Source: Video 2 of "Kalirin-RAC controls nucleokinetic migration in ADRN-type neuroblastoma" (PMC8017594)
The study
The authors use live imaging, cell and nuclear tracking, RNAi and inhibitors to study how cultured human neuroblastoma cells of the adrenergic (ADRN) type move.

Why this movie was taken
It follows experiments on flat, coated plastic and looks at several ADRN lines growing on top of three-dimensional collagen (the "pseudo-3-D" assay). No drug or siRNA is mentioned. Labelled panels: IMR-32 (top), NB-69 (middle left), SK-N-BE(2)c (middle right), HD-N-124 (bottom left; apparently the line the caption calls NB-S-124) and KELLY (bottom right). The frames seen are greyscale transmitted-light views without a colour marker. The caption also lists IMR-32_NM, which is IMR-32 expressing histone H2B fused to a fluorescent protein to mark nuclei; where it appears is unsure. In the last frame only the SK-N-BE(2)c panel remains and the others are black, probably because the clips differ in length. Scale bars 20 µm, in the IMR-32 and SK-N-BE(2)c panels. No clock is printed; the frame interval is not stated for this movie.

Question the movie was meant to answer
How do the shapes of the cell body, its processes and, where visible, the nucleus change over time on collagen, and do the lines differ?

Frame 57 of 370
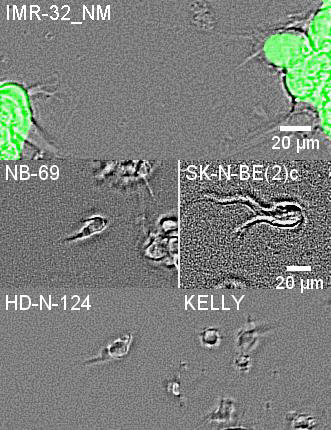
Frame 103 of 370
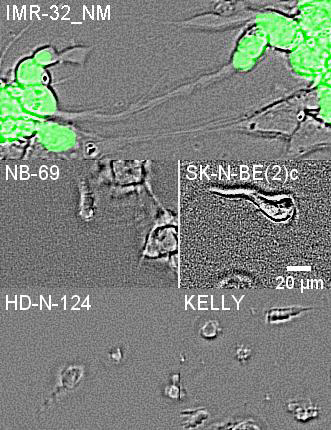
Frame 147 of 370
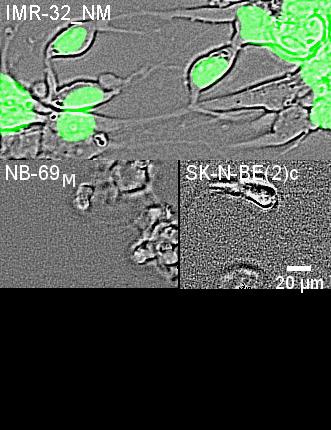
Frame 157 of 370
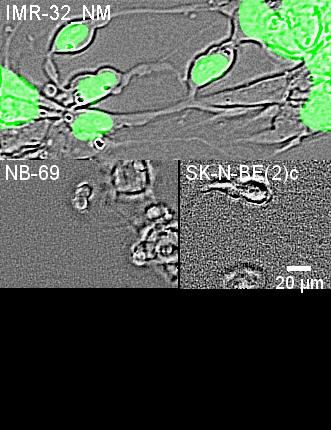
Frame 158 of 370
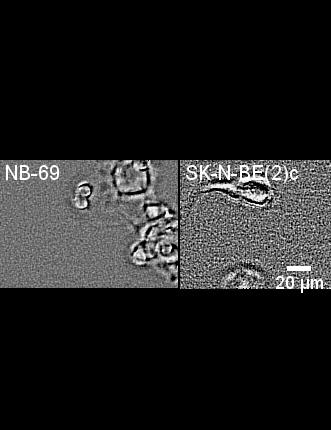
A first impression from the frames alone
Broad, flat cell bodies without H2B signal sit beside the labelled aggregates and may have built the bridge. The notes do not describe these bodies. By 63–83 a granular, spread, polygonal body emerges below the right aggregate and stays to 157. It has sharp straight edges, long tapering processes toward the gap and no H2B signal, while adjacent cells are saturated with it. Several early strands crossing the gap (63–104) trace back to its front, before labelled nuclei leave the aggregates. A textured unlabelled patch also appears below the left aggregate (about 114–147). The body looks more like a spread mesenchymal cell than a compact neuronal soma. Inference: a reporter-negative or differently differentiated cell may pioneer tracks that labelled neuron-like cells then use. Alternatives are a lamella whose labelled nucleus is hidden in the aggregate, reporter silencing, or a dead or anucleate sheet.

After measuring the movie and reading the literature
Unlabelled flat cells flank clumps; bridge role unsupported
In one clip, flat cells beside glowing neuroblastoma clumps show no nuclear label, probably because some cells of this culture carry little or no visible marker, and the main strand between the clumps appears to be the leading process of a labelled cell rather than theirs.

What is missing comes first: no DNA stain, z-stack or lineage marker was available, so whether these flat bodies have nuclei of their own, or a different identity, is untested. The pioneering idea rests on a single bridge in one clip, and the evidence for that bridge mostly goes against it.

Neuroblastoma lines are mixtures in which large flat cells can arise beside compact neuron-like cells. In this clip a granular body below the right aggregate becomes a taut polygon by frame 83 and at least two adjoining bodies later; an unlabelled sheet lies under the left aggregate. Green excess in the right bodies is zero in 7 of 8 frames, against about 115 in labelled areas. The overlay looks thresholded, so dim label would vanish. Upward drift of roughly 17-23 µm explains part of the 'emergence'.

Why dark? Video 7 shows at least three label-negative cells, in two of three conditions, next to bright neighbours. They are ordinary spindles. Nuclear brightness also varies in Videos 3 and 6 and, by eye, in the untreated panel of Fig S1D. Against this, no whole negative cell was recognised in four frames of untreated Video 1, and the negative cells in Video 7 were all treated. My detector missed visible negatives, so its counts carry no weight. Mosaic or dim reporter remains the likeliest account, about 60%; a lamella of a labelled cell remains possible. Spreading alone does not prove a mesenchymal state, because labelled cells in Video 7 spread too.

Did they build the bridge? By eye in contrast-equalised frames, the main strand grows from a labelled right-hand cell to the process of a labelled left-hand cell, and that right-hand nucleus advances along it. A second, lower strand does meet the flat body, but it enters from below the panel, so its maker is unseen. No label lies in the lower gap in four of four frames, 104-157. This argues against use within the clip, not for ever.

Fig 1H appears to crop this same strand; Figs 4D, 6K and S9 lack the resolution to show such cells. The text I read does not mention them. Nearest opened work, PMC2647534, already describes spontaneous flat cells in neuroblastoma culture. What remains is a caution: cells without visible H2B would escape nuclear tracking.

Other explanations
1. Lamella or sheet of a labelled cell whose nucleus lies in the aggregate (about 25%). For: right bodies touch labelled nuclei throughout; labelled cells make unlabelled fan-shaped processes; no nucleus demonstrated. Against: two bounded, granular bodies.
2. Flat S-type/mesenchymal-like subpopulation (about 20%, overlaps with the best explanation). For: shape; such cells arise in neuroblastoma lines. Against: labelled cells also spread as polygons in Video 7, though treated; no marker.
3. Reporter-negative flat cell pioneers tracks used by labelled cells (about 3%). Against: main strand assigned to a labelled cell (1 of 1 event); 0 label in the lower gap in 4 of 4 frames. For: one lower strand meets the flat body; origin unseen.
4. Dead or anucleate sheet (about 5%). Against: shape changes and taut processes over about 100 frames. No viability test.
5. Thresholded display of dim H2B: cannot be separated from true negativity; part of the best explanation.

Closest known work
Nearest: PMC2647534 (opened passages): N-, I- and S-type cells arise spontaneously in neuroblastoma culture; S-type are large and flat. Same: flat cells among neuroblastic ones. Differs: fixed or induced lines; no live migration, and IMR-32 not in passages read. Left as new: only one unstained clip of flat, label-negative bodies next to migrating IMR-32 cells.
PMC2001500 (opened): neuroblast-like and epithelial-like cells in lines, interconverting; IMR-32 classed as neuroblast-like, which counts somewhat against a flat IMR-32 subset.
PMC8334291 (opened passages; abstract): substrate-adherent tumour-derived cells protect neuroblastic cells. Differs: survival, not tracks.
PMC6449373 (opened passages): ADRN and MES states interconvert spontaneously; MES migratory. Differs: induced NOTCH, transwell.
Searches for mesenchymal leaders with adrenergic followers and collagen invasion showed no neuroblastoma match; limited search. From memory, untested: repository notes that IMR-32 contains small and large flat cells.

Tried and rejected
Nucleolus tracking: jumped between texture features. Particle drift tracking: one particle stuck, so rough registrations used. Automatic negative-cell detector: failed its positive control in Video 7 RAC1 (0 flags in 3 frames) and in Video 1 its 6 flags were text, cut-off processes or specks; eye counts used instead. Distance from labelled components to the lower strand at frame 106 was 38.6 and 85.0 px, but the points were set by hand and it adds little. Video 6 segmentation: brightness range only; no claim that dim cells lead. Video 7 background box hit green speckle (6.8), unused. Searches in checks: mostly unrelated studies.

